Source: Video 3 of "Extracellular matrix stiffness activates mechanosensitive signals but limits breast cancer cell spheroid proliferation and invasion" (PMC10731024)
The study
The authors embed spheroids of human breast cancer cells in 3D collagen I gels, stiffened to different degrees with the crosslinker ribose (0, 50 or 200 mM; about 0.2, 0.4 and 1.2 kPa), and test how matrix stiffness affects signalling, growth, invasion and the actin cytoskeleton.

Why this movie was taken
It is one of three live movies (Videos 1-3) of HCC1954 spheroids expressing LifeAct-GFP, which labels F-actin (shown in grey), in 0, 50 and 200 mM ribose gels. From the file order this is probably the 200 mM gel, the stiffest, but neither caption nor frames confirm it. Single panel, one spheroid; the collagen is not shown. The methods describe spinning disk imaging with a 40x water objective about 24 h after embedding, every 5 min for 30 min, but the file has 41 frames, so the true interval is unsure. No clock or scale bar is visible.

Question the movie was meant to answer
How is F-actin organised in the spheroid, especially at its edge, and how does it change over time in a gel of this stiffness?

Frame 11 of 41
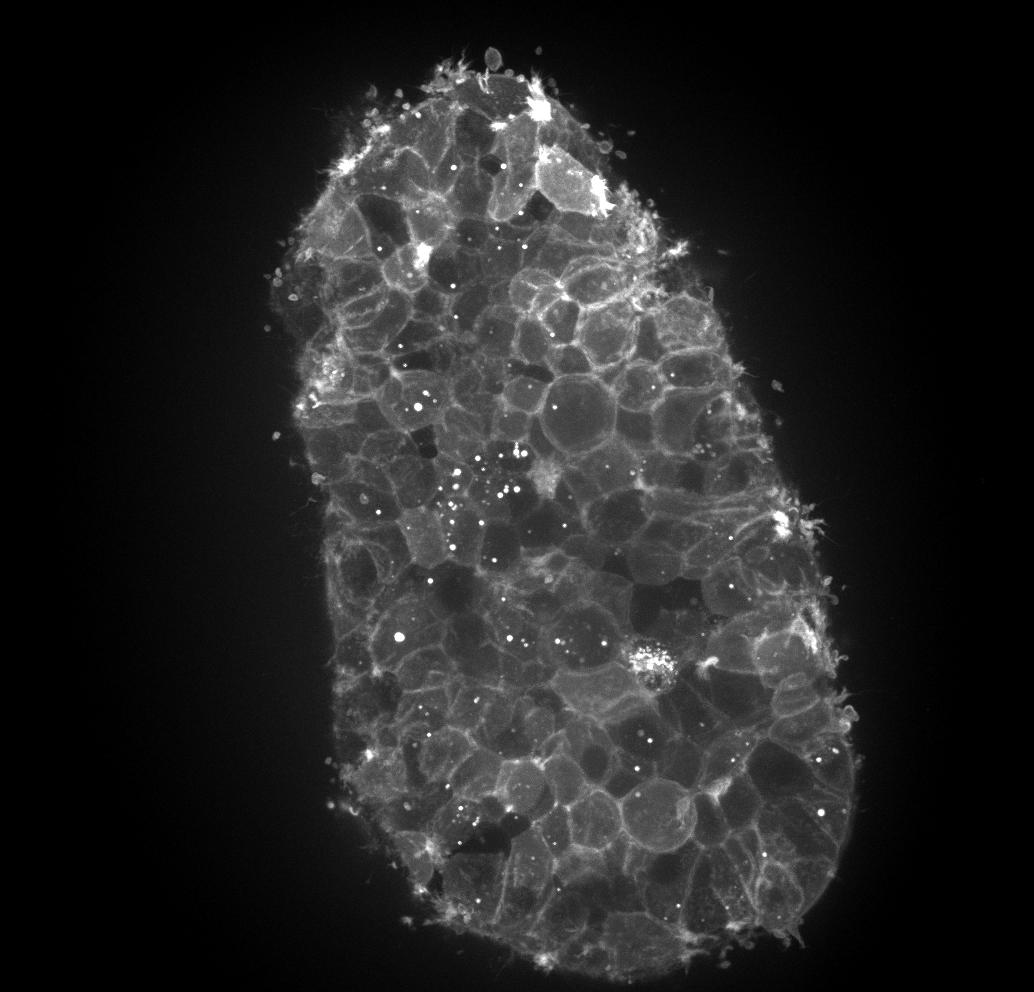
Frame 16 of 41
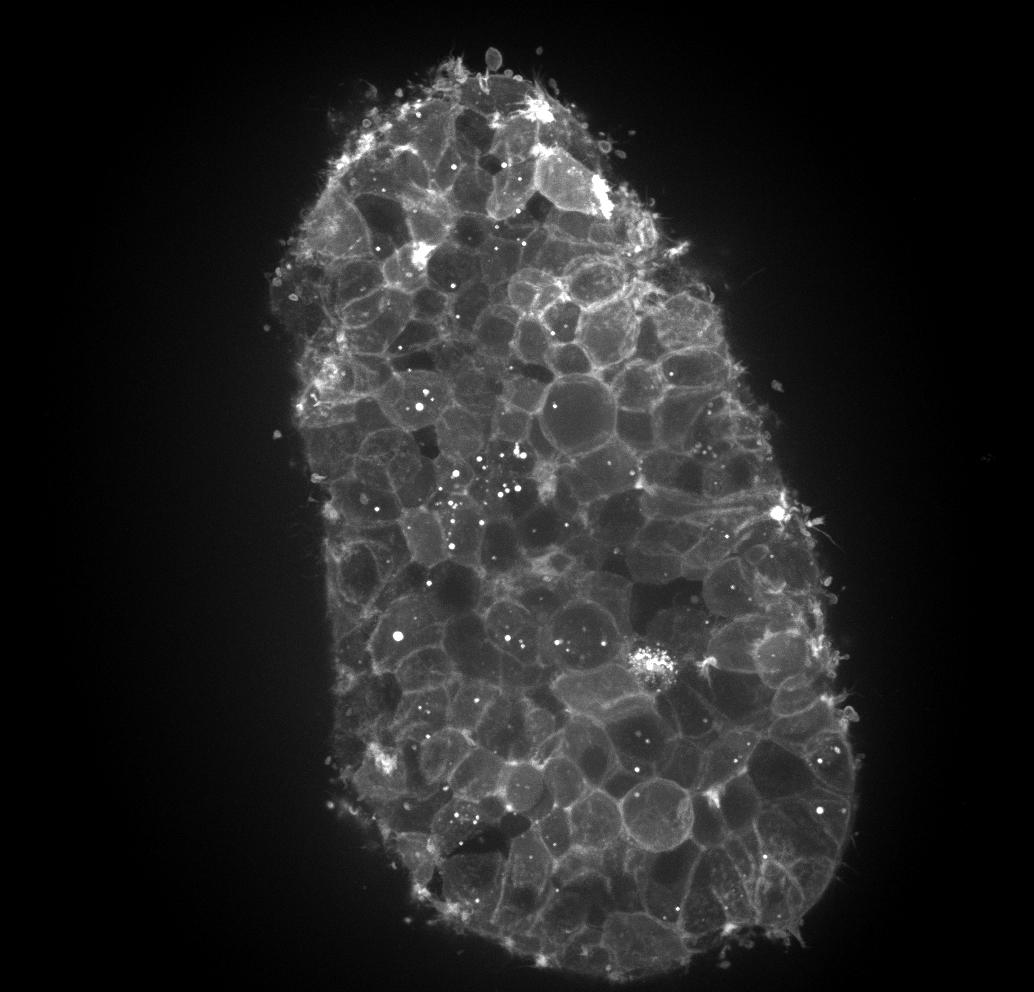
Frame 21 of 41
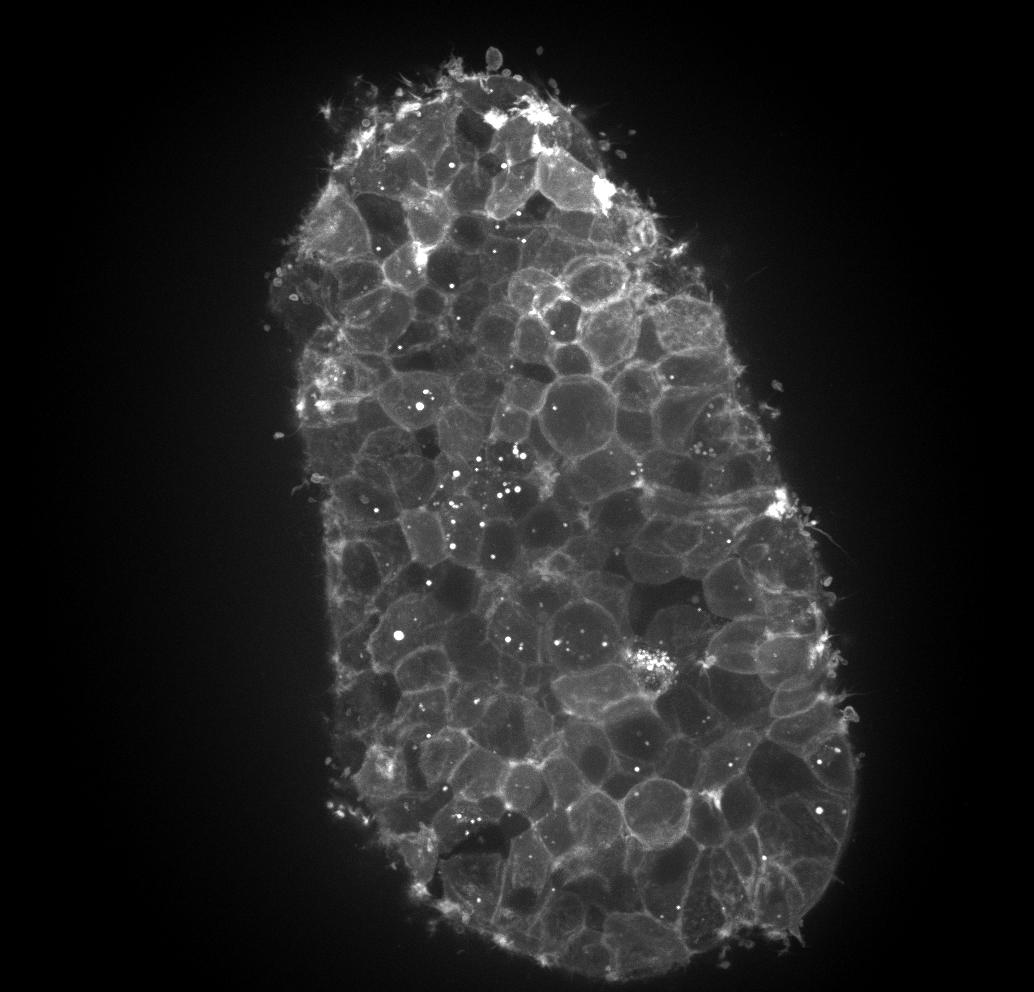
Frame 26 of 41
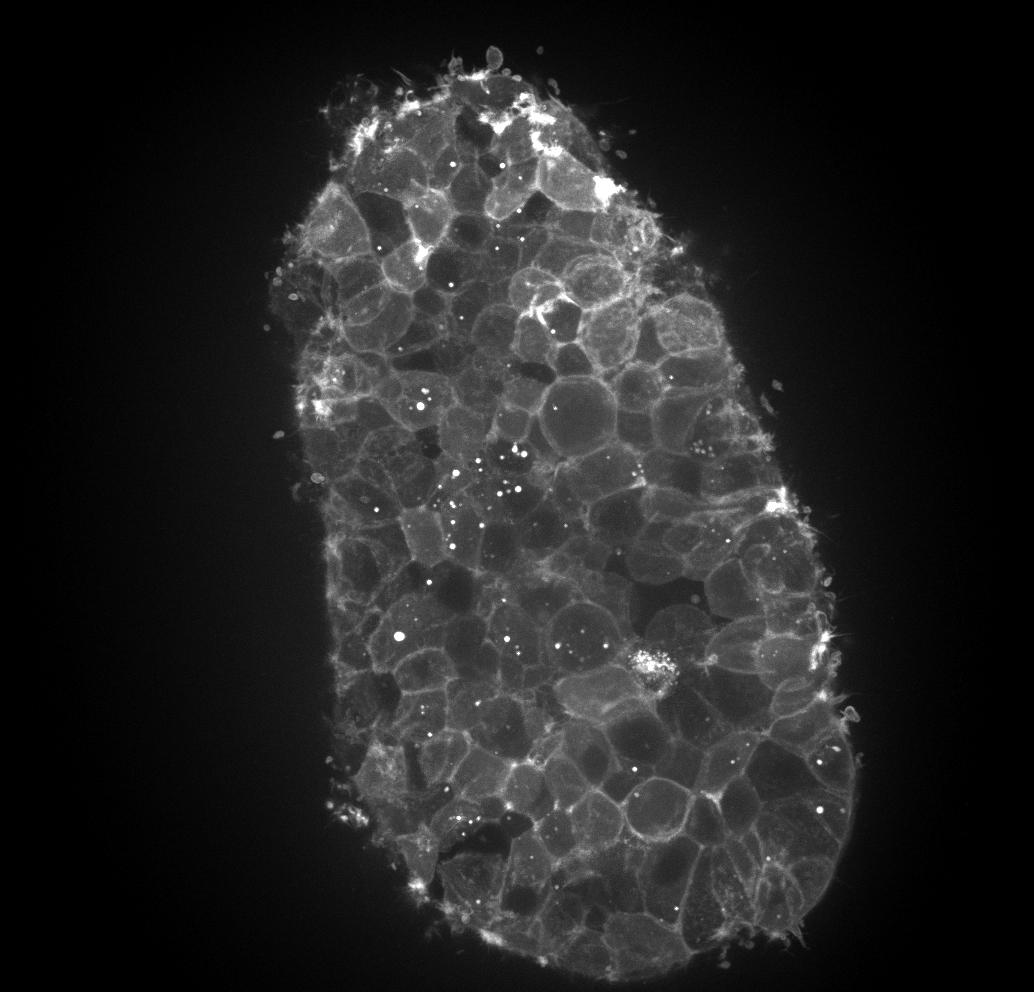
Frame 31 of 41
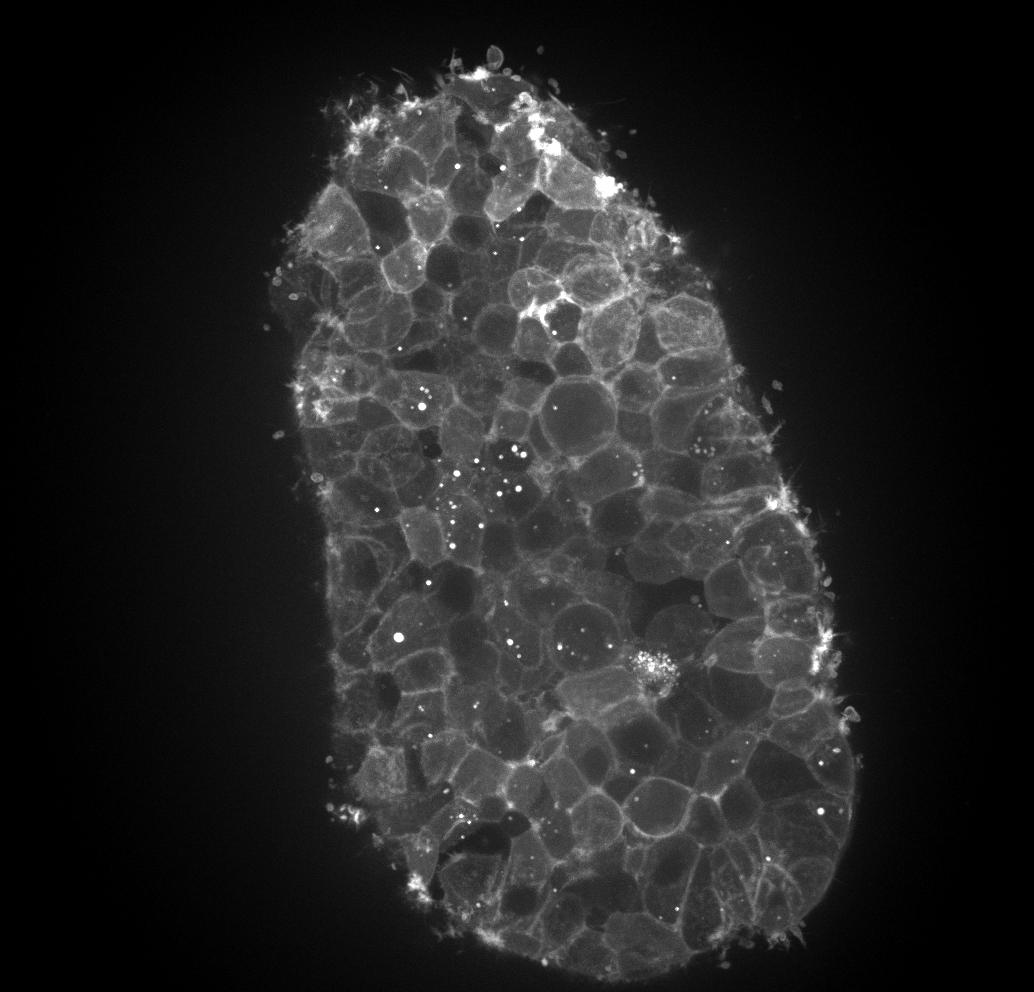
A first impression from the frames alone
Junctional F-actin builds as branched streaks, then condenses into an arch over one neighbour. Seen: a bright vertex by about frame 9 grows into thick branching streaks between about 21 and 30. These condense by 35-36 into an arch-shaped wedge on one side of the dark profile, capping the inward neighbour, with a narrow band on the other side. The band thins by 41 but the arch stays. This one-sided ending does not look like a closing extrusion ring. Inference: one cell may be constricting, sending a cap-like protrusion between neighbours, or reinforcing one loaded junction. The dark profile could be a low-expressing cell or a small actin-lined lumen.

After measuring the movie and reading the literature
Actin cap builds where tumour cells meet
Well inside the outline of one breast-cancer spheroid, a bright actin patch appears where several cells meet and settles into a cap over one of them; this was seen once, although looser actin flare-ups occur elsewhere in this movie and in the softer-gel movies.

What could not be tested comes first: there is no z-stack, no label for cell ownership and no junction, myosin or lumen marker. Cause and mechanism are therefore open.

What is seen, once in one movie, is a patch of F-actin well inside the spheroid outline that ends as an arch over one cell. Bright pixels in the arch box number about 70-110 until frame 20, about 250 by frame 27 and 340 by frame 38. The local rise, 58, exceeds the 99th percentile of inner rises, 31. In-plane drift is at most 0.6 pixel. The patch saturates, so its true brightness is unknown.

The first reader's sequence needs correcting. The bright vertex at frame 9 lies about 25 pixels away, at the top of the dark profile, and becomes the narrow band. The arch starts separately, as beads and streaks at frames 17-22. A Y-shaped septum above it also disappears, but mostly after frame 29, once the arch has risen.

The dark profile does not shrink and no ring closes round it, so its extrusion is unlikely. Its grey level resembles neighbouring cell bodies and exceeds that of a nearby crevice, so it is more likely a dim cell than a lumen. The best reading is a lasting actin flare where several cells meet, either protrusion or reinforcement (about 65%).

Several measurements weigh against it. The arch-box mean was 135 at frame 1 and peaked at only 147. The surrounding group's actin signal ends near its starting value, so actin may have been redistributed, not newly assembled. Two neighbouring cells brighten slightly at the same time, and sharpness falls 30% over the movie, so slow focus drift remains a serious rival (about 20%). It explains less well a rise over seven frames with branching.

The arch is not exceptional in size: it ranks seventh of ten in its own movie. Of four other sites viewed there, three form a wedge at a vertex. Both other movies have loose flares at or near contacts, but none of the five sites viewed ends in a lasting arch. Flaring is thus not confined to the stiff gel; rates were not compared.

The source paper shows this spheroid as the 200 mM example in Fig. 3F, but analyses its outer edge. The nearest opened result is dynamic actin protrusions at MDCK contacts, with endothelial junctional lamellipodia close behind. Only the setting and this single arch are new, so interest is modest.

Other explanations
1. Focal drift or a structure entering the plane/projection (about 20% for the arch; about 50% for the septum loss). For: texture gives way to clean outlines, sharpness falls 30%, interior median falls 11%; similarity to frame 21 is 0.75-0.76 at frames 1 and 41; left cell and big right cell brighten slightly with the arch. Against: main rise takes about 7 frames inside a slow drift, and shape passes through branches. The bright punctum at (553,332) persists by eye, but its automatic tracking failed at frames 29 and 37.
2. Squeezing or exit of the small upper wedge profile, arch as residue (about 8%). For: its septum disappears. Against: it fades mainly after the arch has risen, its area was not reliably measured (watershed 643 to 537 px with jumps to 961), no debris.
3. Lumen with apical actin (about 3%). Against: dark profile grey 72-84, like cell bodies (63-78, 66-67) and above the nearby crevice (46-52); not lined all round.
4. Closing extrusion ring around the dark profile (about 2%). Against: right and lower sides do not form a bright ring; area does not fall. One-sidedness alone does not exclude extrusion (PMC7810754).
5. Cell-in-cell invasion (<2%): no engulfment seen.
6. Display or bleach scaling: rejected as sole cause, because junctions in the same frames end dimmer.

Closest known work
Nearest opened: PMC10173786: LifeAct-GFP MDCK monolayers form Arp2/3- and WAVE2-dependent protrusions from F-actin clusters at cell contacts. Same: actin clusters at contacts in living epithelial cells. Differs: 2D polarised monolayer, small structures, no arch described in the passages read.
PMC5738342 (opened): endothelial junction-associated intermittent lamellipodia overlap the neighbour, then retract into the contact. Differs: endothelium, junction markers.
PMC7810754 (opened): MDCK apoptotic extrusion with discontinuous cables and lamellipodia. Differs: caspase-positive dying cell.
PMC11888364 (abstract only): Fimbrin at tricellular junctions under tension. PMC6119192 (abstract only): junction-based lamellipodia.
What is left as new: only the setting (a breast-cancer spheroid in 3D collagen) and one example of a lasting one-sided arch. None of 10 searches returned such flares in a breast-cancer spheroid.

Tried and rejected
Repeated frames and XY drift: rejected. Display scaling as sole cause: rejected. Uniqueness: the arch ranks 7th of the ten largest inner rises in its own movie. Extrusion ring: not supported by area. My first reading that the septum fades as the arch grows was wrong: it fades mostly after. Watershed areas of most neighbours jumped and were discarded. Punctum tracking was contaminated by the arch. Rise sizes were not compared across stiffness, because frame intervals are unknown. First script failed on array shape.

